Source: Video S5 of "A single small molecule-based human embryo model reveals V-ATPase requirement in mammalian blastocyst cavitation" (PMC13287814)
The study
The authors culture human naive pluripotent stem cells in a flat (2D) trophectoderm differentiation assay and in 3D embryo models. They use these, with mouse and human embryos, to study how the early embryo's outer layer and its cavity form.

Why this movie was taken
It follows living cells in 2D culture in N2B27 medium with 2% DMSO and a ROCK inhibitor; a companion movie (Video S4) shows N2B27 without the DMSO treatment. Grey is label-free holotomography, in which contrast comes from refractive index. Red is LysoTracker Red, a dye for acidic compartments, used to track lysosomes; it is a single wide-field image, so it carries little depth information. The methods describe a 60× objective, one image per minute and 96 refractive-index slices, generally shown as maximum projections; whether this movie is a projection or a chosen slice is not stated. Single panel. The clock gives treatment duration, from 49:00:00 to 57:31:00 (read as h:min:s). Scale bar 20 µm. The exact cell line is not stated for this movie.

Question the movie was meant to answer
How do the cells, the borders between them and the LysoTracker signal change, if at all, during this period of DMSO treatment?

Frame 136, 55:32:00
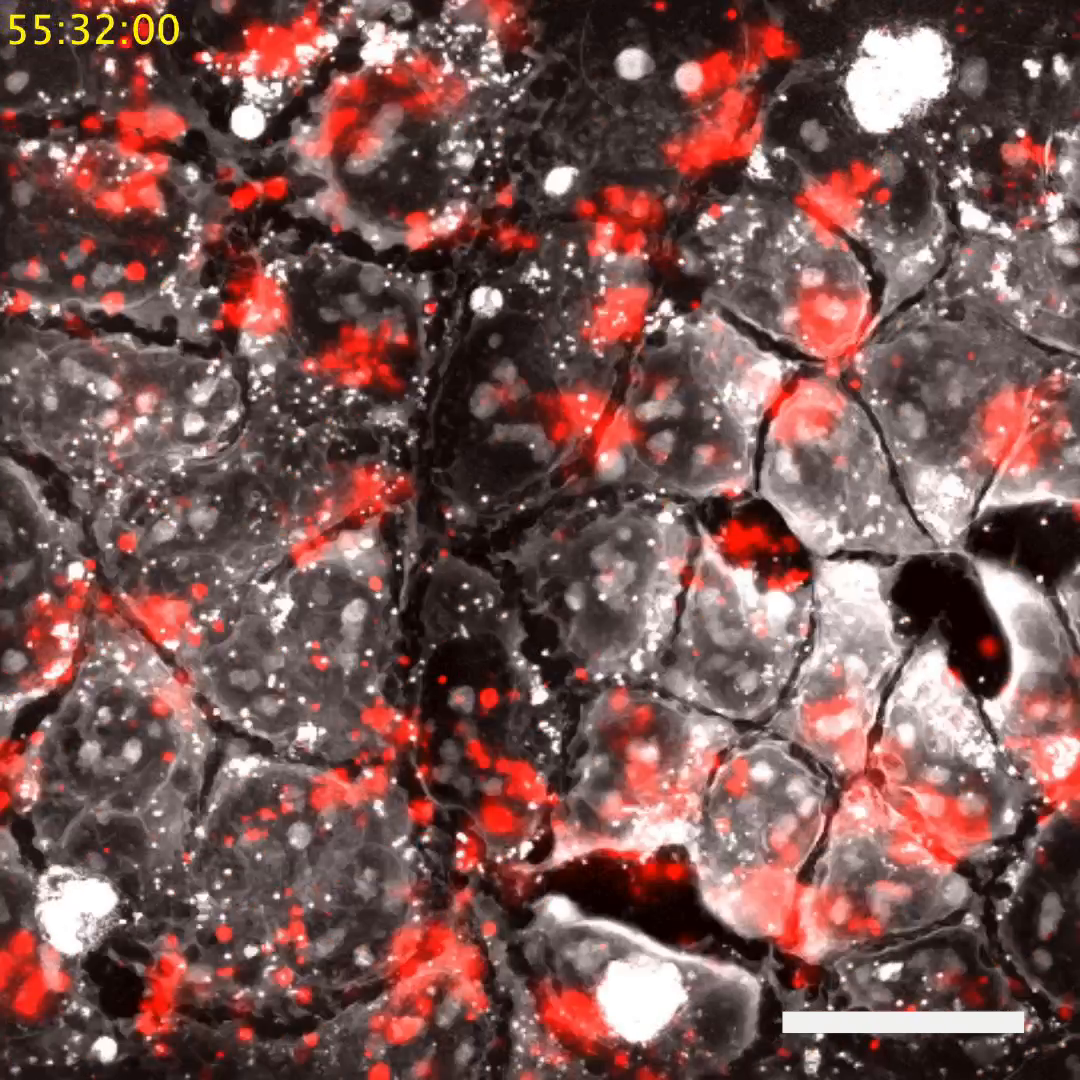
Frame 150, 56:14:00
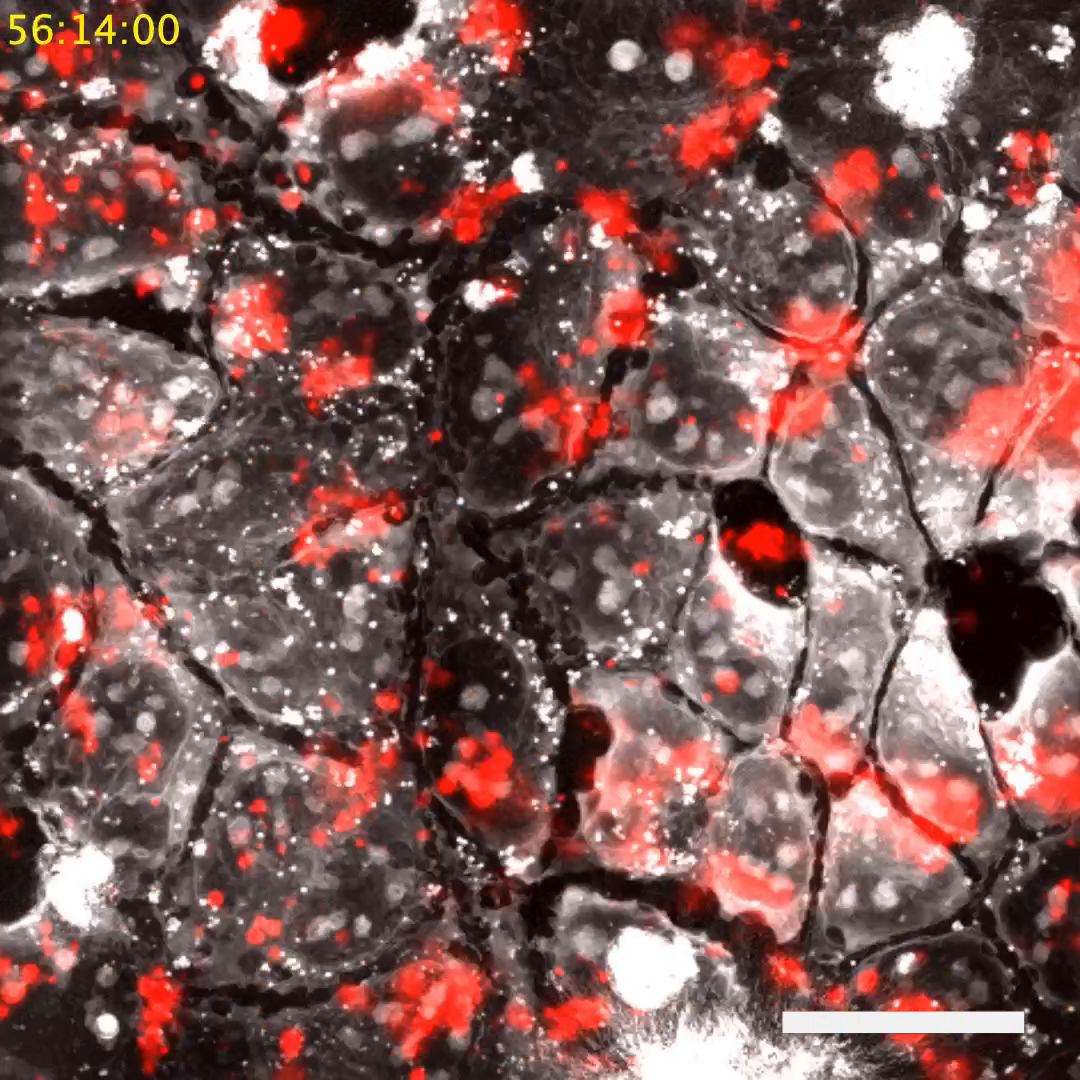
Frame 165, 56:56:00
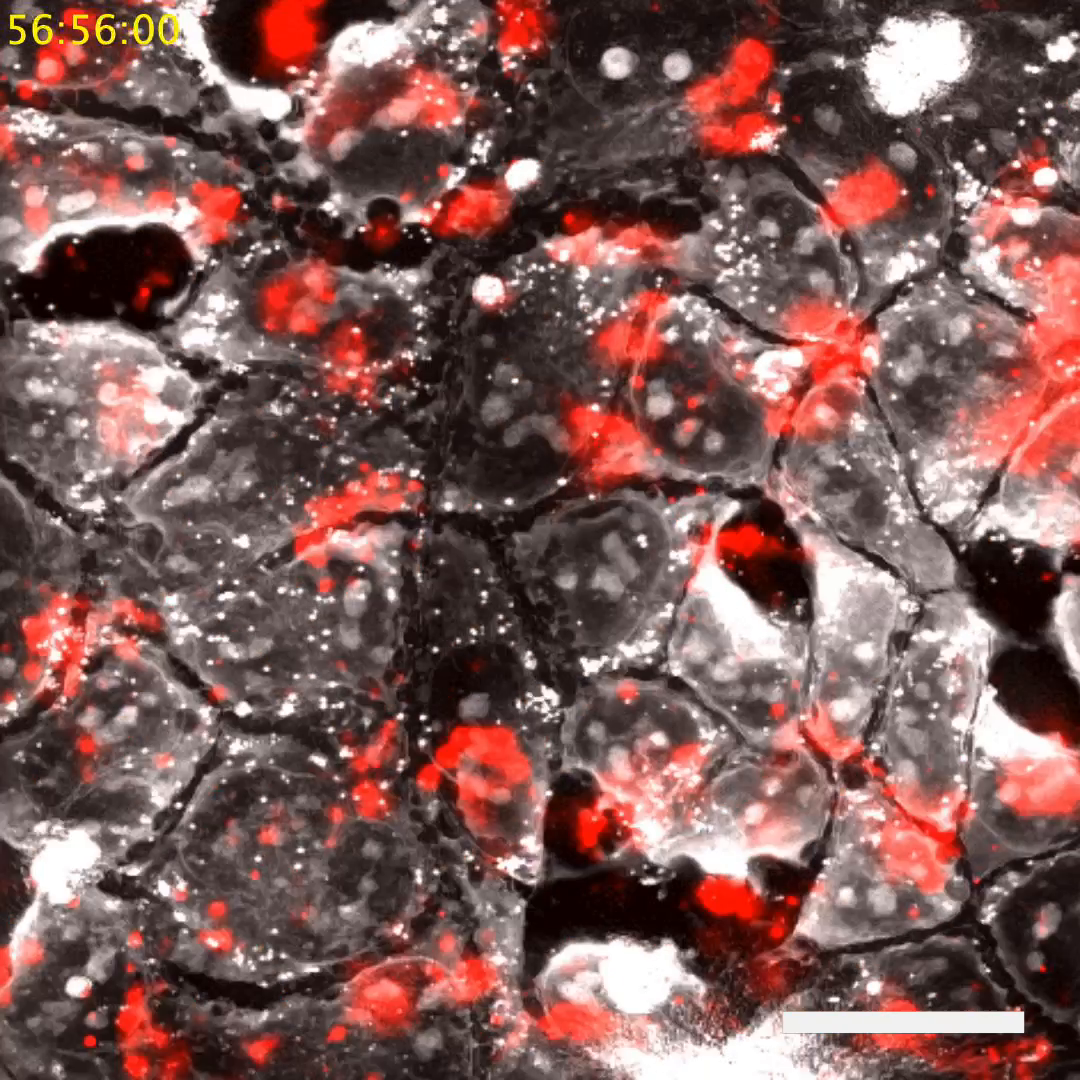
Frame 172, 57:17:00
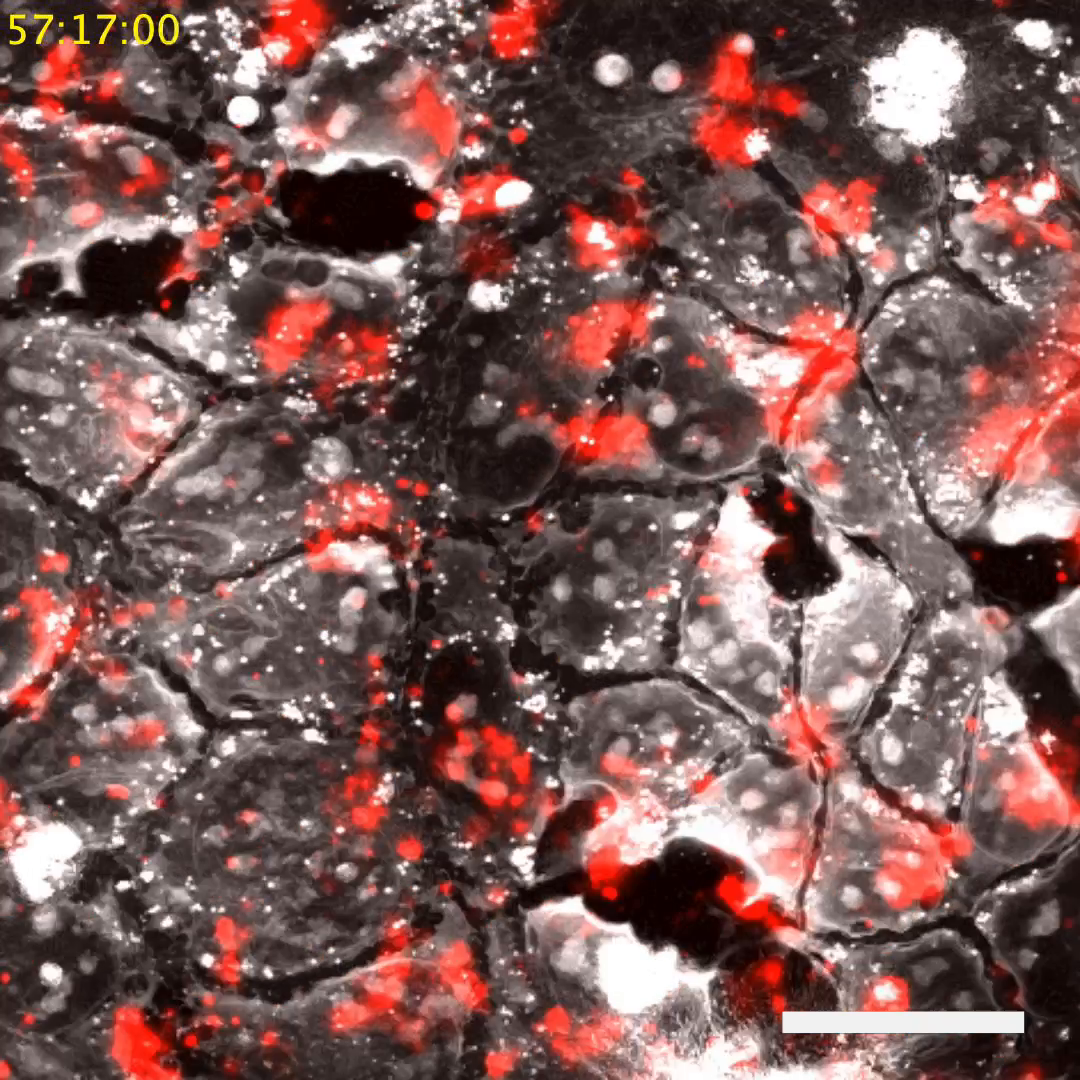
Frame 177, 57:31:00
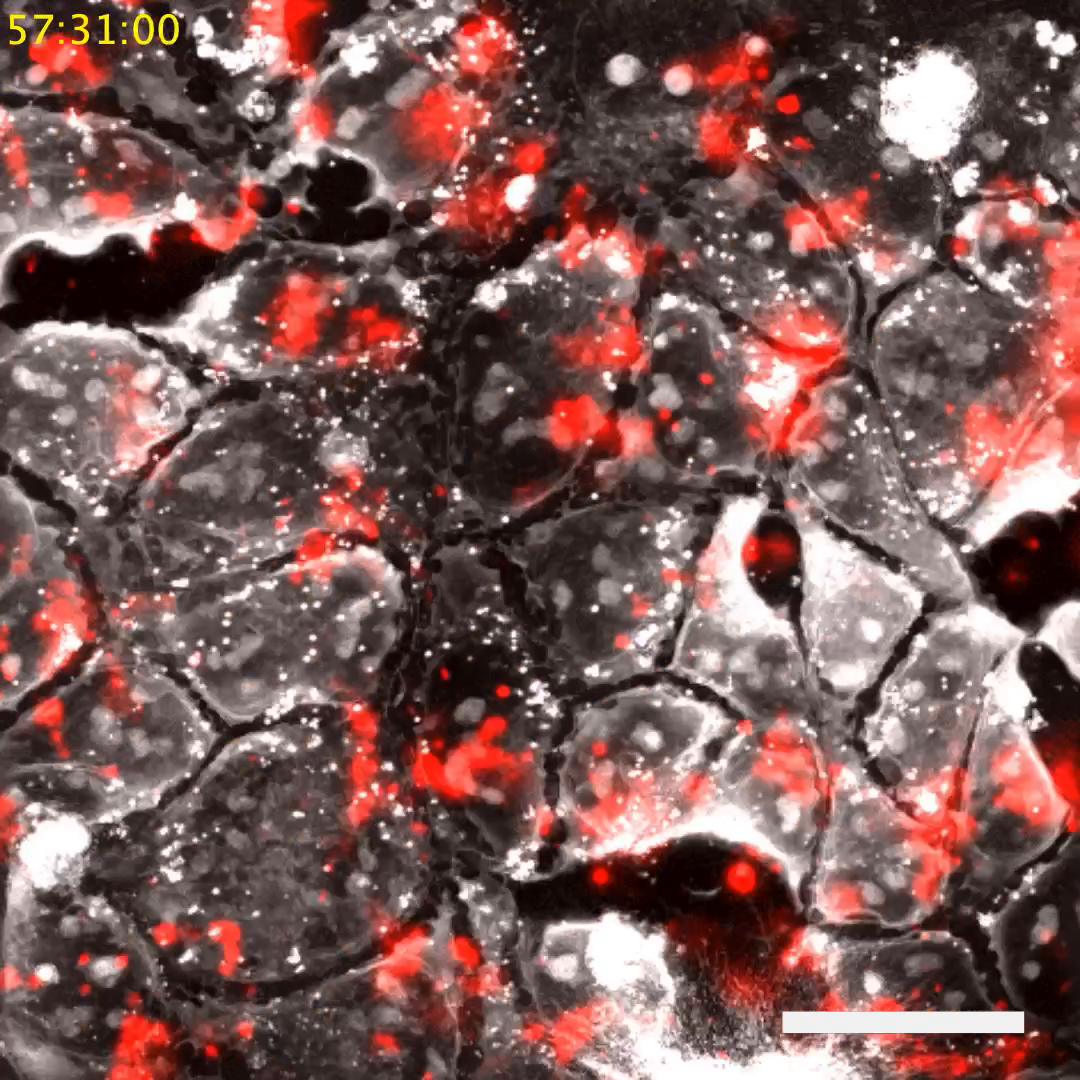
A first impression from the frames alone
LysoTracker signal gathers at a multicellular corner and extends along the adjoining border after the late signal rise. From 55:32 the signal forms a branched patch at a corner where several cells meet. By 55:46-56:56 it also follows a diagonal border as a band several micrometres long, while nearby borders carry little. It stays at this corner for well over an hour. Scattered perinuclear lysosomes would not be expected to trace a junction. Lysosomes could be delivered to, or docked at, a selected border, which is what the experiment set out to look for. This border stays a narrow cleft, so if delivery occurs it is not followed by opening here within the recording. Overlapping cell edges or out-of-focus blur could look similar.

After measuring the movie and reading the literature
Acid-organelle patch overlaps one cell border
Acidic organelles do overlie one cell border, but as a broad patch reaching into both neighbouring cells that was already there before the signal rose, and in the rest of the field the dye does not favour borders.

Depth, the raw red channel and junction markers cannot be tested here, and the local claim rests on one site in one movie. 

Cells treated with DMSO open fluid-filled clefts between neighbours, and the authors propose that lysosomes help. The first reader saw LysoTracker gather at a corner and run along one border, as if delivered there.

The red is there. The corner goes from almost none to about 0.4-0.8 of scorable pixels and stays well occupied for over an hour. The band is different: its position was already 65-82% red in 4 of 4 times before the field-wide rise, and a dark cleft then became visible across the patch. The patch reaches micrometres into both flanks, and dark cleft makes up only 9-20% of it in 16 of 16 times.

The overlay adds red to grey and clips at 255. I first took this as the main reason for the line. Tested at 16 times, it is not: observed contrast (1.01-1.58) exceeded a flat clipped patch (1.00-1.23) in 16 of 16, and unclipped pixels, though biased upward, agree at 1.05-1.60. A modest real peak at the cleft is likely.

Across the field, borders carried less red than displaced masks in 74 of 74 times, and neither borders nor branch points were enriched in any. Branch points did exceed shuffle, without significance, in 14 of 53 early times. The same mask detected planted signal in 4 of 4 times when 30% of border tiles were painted, but in 1 of 4 at 10%. It rules out a broad preference, not a few chosen borders. Six to 14 of about 100 border tiles are as strongly red, so this one is not unique.

The threefold rise in red area takes under half an hour, in every quadrant, then stops; a technical cause is likely but unproven. The published panel of apparently the same field shows no obvious jump, though contrast was processed.

Other movies: 0 of 3 allow the test.

The source already says that small lysosomes lie in blebbed boundaries and coincide with microlumens. Figs 4, 5, S10 and S11 hold no distance-to-border measurement. Basolateral vesicle secretion is known in mouse embryos.

Best reading: cell-body lysosome clusters overlapping a border in projection, about 65%. Positioning or docking at this border, about 22%. Confocal LAMP1 with ZO-1 would settle it.

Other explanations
1. Lysosomes positioned or docked at this selected border, about 22%. For: residual peak 16 of 16 times, persistence, and the source's statement that small lysosomes lie in blebbed boundaries. Against: broad patch, and 5-13 other border tiles are as red by chance or otherwise. One site; docking was not tested.
2. Acidic content or debris inside the cleft, about 10%. For: residual peak; red bodies visible in open cavities nearby. Against: red also extends micrometres into cytoplasm.
3. Pure display effect, about 3%. Against: observed contrast exceeds the clipping model 16 of 16 times.
The rise: focus, exposure, dye or display against real acidification is undecided; abrupt field-wide timing favours a technical cause.

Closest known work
Nearest: PMC13287814 (source, opened). Same: lysosomes at boundaries and with microlumens, same culture. Left over: only this one persistent patch and its timing relative to cleft visibility, which is not established as docking.
PMC6912163 (opened, passages): mouse E3.0 actin-coated vesicles along basolateral membranes, secreted between cells at lumen onset. Differs: not LysoTracker, about 60 s events.
PMC10688112 (opened, passages): LysoTracker and LAMP1 intensity in mouse embryos under mTOR inhibition; passages returned give no border position.
PMC10656516 (abstract only): hydraulic microlumens in lipid vesicles.

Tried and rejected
First border mask covered 22-26% of the field and caught dark nuclei; replaced by stricter masks of 5-7% and, at half resolution, 7.6-9.9%, which still contain some non-border dark structures. Naive R-G>150 showed no clear border difference. Smoothed-patch model underestimated peaks. My claim that clipping mainly makes the line was tested at 16 times and dropped. Edge softening cannot separate defocus from gain. A full-resolution run at all times gave no output and was repeated at half resolution.

